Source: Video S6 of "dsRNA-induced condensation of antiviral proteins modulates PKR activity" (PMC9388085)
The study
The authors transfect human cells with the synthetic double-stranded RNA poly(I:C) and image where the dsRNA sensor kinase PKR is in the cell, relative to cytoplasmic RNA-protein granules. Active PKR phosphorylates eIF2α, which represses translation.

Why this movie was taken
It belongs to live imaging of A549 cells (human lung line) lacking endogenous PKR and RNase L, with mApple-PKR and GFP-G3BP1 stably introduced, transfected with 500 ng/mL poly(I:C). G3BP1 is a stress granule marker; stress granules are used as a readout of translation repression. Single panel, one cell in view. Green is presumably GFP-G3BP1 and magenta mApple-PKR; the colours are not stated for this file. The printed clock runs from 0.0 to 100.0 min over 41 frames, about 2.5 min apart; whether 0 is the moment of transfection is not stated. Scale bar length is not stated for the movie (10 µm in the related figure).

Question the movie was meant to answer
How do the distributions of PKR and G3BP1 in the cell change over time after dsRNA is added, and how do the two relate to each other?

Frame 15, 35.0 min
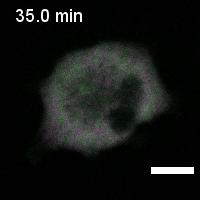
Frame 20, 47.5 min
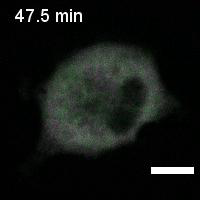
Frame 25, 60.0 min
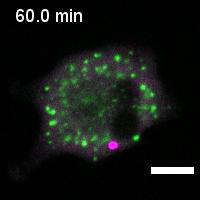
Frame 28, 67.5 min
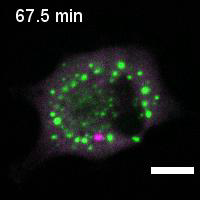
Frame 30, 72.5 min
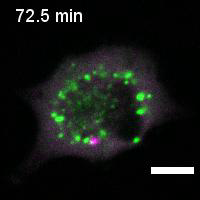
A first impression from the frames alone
One visible PKR cluster precedes a cell-wide stress granule response by about 5 min. Frames: both proteins are diffuse at 47.5 min, one intense PKR cluster is present at 50 min, G3BP1 is still dissolved at 52.5 min, and small granules fill much of the cytoplasm by 55 min, including far from the cluster. Established: active PKR phosphorylates eIF2α, and blocked initiation promotes G3BP1 granules. Inference: one local dsRNA site may be enough for a global, switch-like arrest, with active PKR or phosphorylated eIF2α diffusing through the cell, or with unclustered PKR doing most of the work. The interval is an upper-level timing at 2.5 min sampling in one focal plane.

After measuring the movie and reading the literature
PKR cluster appears minutes before cell-wide stress granules
In this cell one bright cluster of the RNA sensor PKR is seen about five minutes before stress granules form throughout the cell, an order that repeats in the paper's other movies and that the paper itself already reports and counts.

What could not be tested comes first. Nothing here images the whole cell volume, the dsRNA or translation, so whether one dsRNA site is sufficient, and whether the signal diffuses, remains open. The one spatial test possible in this cell went against spread from the cluster: the first granules are no closer to it than chance.

What is seen is clear. No PKR cluster is detected through 47.5 min; at 50 min a saturated cluster lies beside the nucleus. G3BP1 is still smooth at 52.5 min and granular all over the cytoplasm at 55 min; granule counts go from 0 to 39. The lag is 2.5-7.5 min. A visible cluster came first in 7 of 7 responses across five movies, two of them partly judged by eye. Lags run from one frame to 10 min. These are the authors' chosen examples; their count over 125 cells is 93%.

'One cluster' holds less widely: one was visible at granule onset in 4 of 7 responses. Granules began closer to the cluster than chance in two events (S1 lower cell, S7 first cycle), and not in this movie or S4.

The need for active PKR is established by the source: kinase-dead PKR makes clusters but no stress granules in this background (Fig. 4H), and phospho-PKR lies in the cluster (Fig. 1F). Which PKR does the work is disputed: about a third of cluster-forming cells make no granules, 7% make granules first, and Zappa et al. found that disrupting clusters raises eIF2alpha phosphorylation.

One measurement complicates the starting point. Cytoplasmic PKR relative to G3BP1 is flat at 0.921 for seven frames, then 0.860 one frame before the cluster is seen. Recruitment outside the view would explain it; so would a red illumination step, since S1's two cells fluctuate together. In S4, S5 and S7 the fall starts with the visible cluster, not before. Depletion as such is credible: Fig. 5B shows it in the responding cell and not its neighbour.

The finding is correct and already published by the source paper, as a section heading, a count and a plotted 5-min example with one cluster (Fig. 5B), with the same mechanism and caveats. What remains is this cell's lag and a weak one-cell lead. The SI Appendix was not available.

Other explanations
(1) Earlier or further dRIFs out of view: about 50% (not exclusive). For: PKR/G3BP1 fall at frame 20; a second cluster comes into view at frame 41; two clusters at onset in 3 of 7. Against: fall before the visible cluster in only 1 of 4 movies where it could be read (not S4, S5 or S7).
(2) Red illumination/display step at frame 20: about 35% for that step. For: one frame; both cells in S1 fluctuate together by several percent. Against: no such jump in frames 13-19 and the fall deepens; Fig. 5B shows PKR dimming in the responding cell and not its neighbour.
(3) Unclustered PKR does the work, dRIF is a sink (Zappa): about 25%. For: SG-first and dRIF-only cells. Against: granules start near the dRIF in 2 events; a new dRIF precedes the second SG wave in S7, one event, by eye.
(4) Several poly(I:C) entry sites: 15-20%; the authors also leave this open; no test available.
(5) dRIF merely easier to detect than early SGs: about 10%; G3BP1 texture at 52.5 min is at baseline.

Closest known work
PMC9388085 (source, opened): the same result, counted, with the same spread model, caveats and kinase-dead control. Left as new: only this cell's lag and the one-frame-earlier fall in cytoplasmic PKR. PMC9086502 (Zappa et al. 2022, opened): poly(I:C) gives phospho-PKR clusters in about 20 min, about 15 per cell and 5% of PKR, not overlapping G3BP1; differs in cell line (H4) and in reading clusters as sinks limiting eIF2alpha phosphorylation. PMC11234502 (review, opened): dRIFs correlate with PKR activation; gives both views. PMC7008361 and PMC11978871: seen in searches only.

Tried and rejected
SG onset centred on the dRIF in this movie: negative twice; a denser 9-30 px shell at frame 23 (9.6 vs 3.5-5.3 per 1000 px) rests on few granules. First detector rejected: 12-21 false granules in granule-free frames 1-20 and 11-14 in 21-22. Threshold 8 in a check: same fault. Cluster mass before frame 21: picked up bright cytoplasm. PKR depletion gradient toward the dRIF (0.79 near, 0.95 far at frame 22): not claimed, compression rings possible. S1 as a two-cell depletion control: inconclusive, cells fluctuate together. A check: S7 cycle-2 threshold (128) was set on a frame with granules, so its zeros mean nothing; its mask missed the S5 tip dRIF seen in a check and the S1 upper dRIF; weak PKR hits of 18-25 there are likely compression noise, so p values with several such hits (frames 24-25 here) were not used. My earlier statement that granules start near the dRIF in S4 was withdrawn: the test went against it.

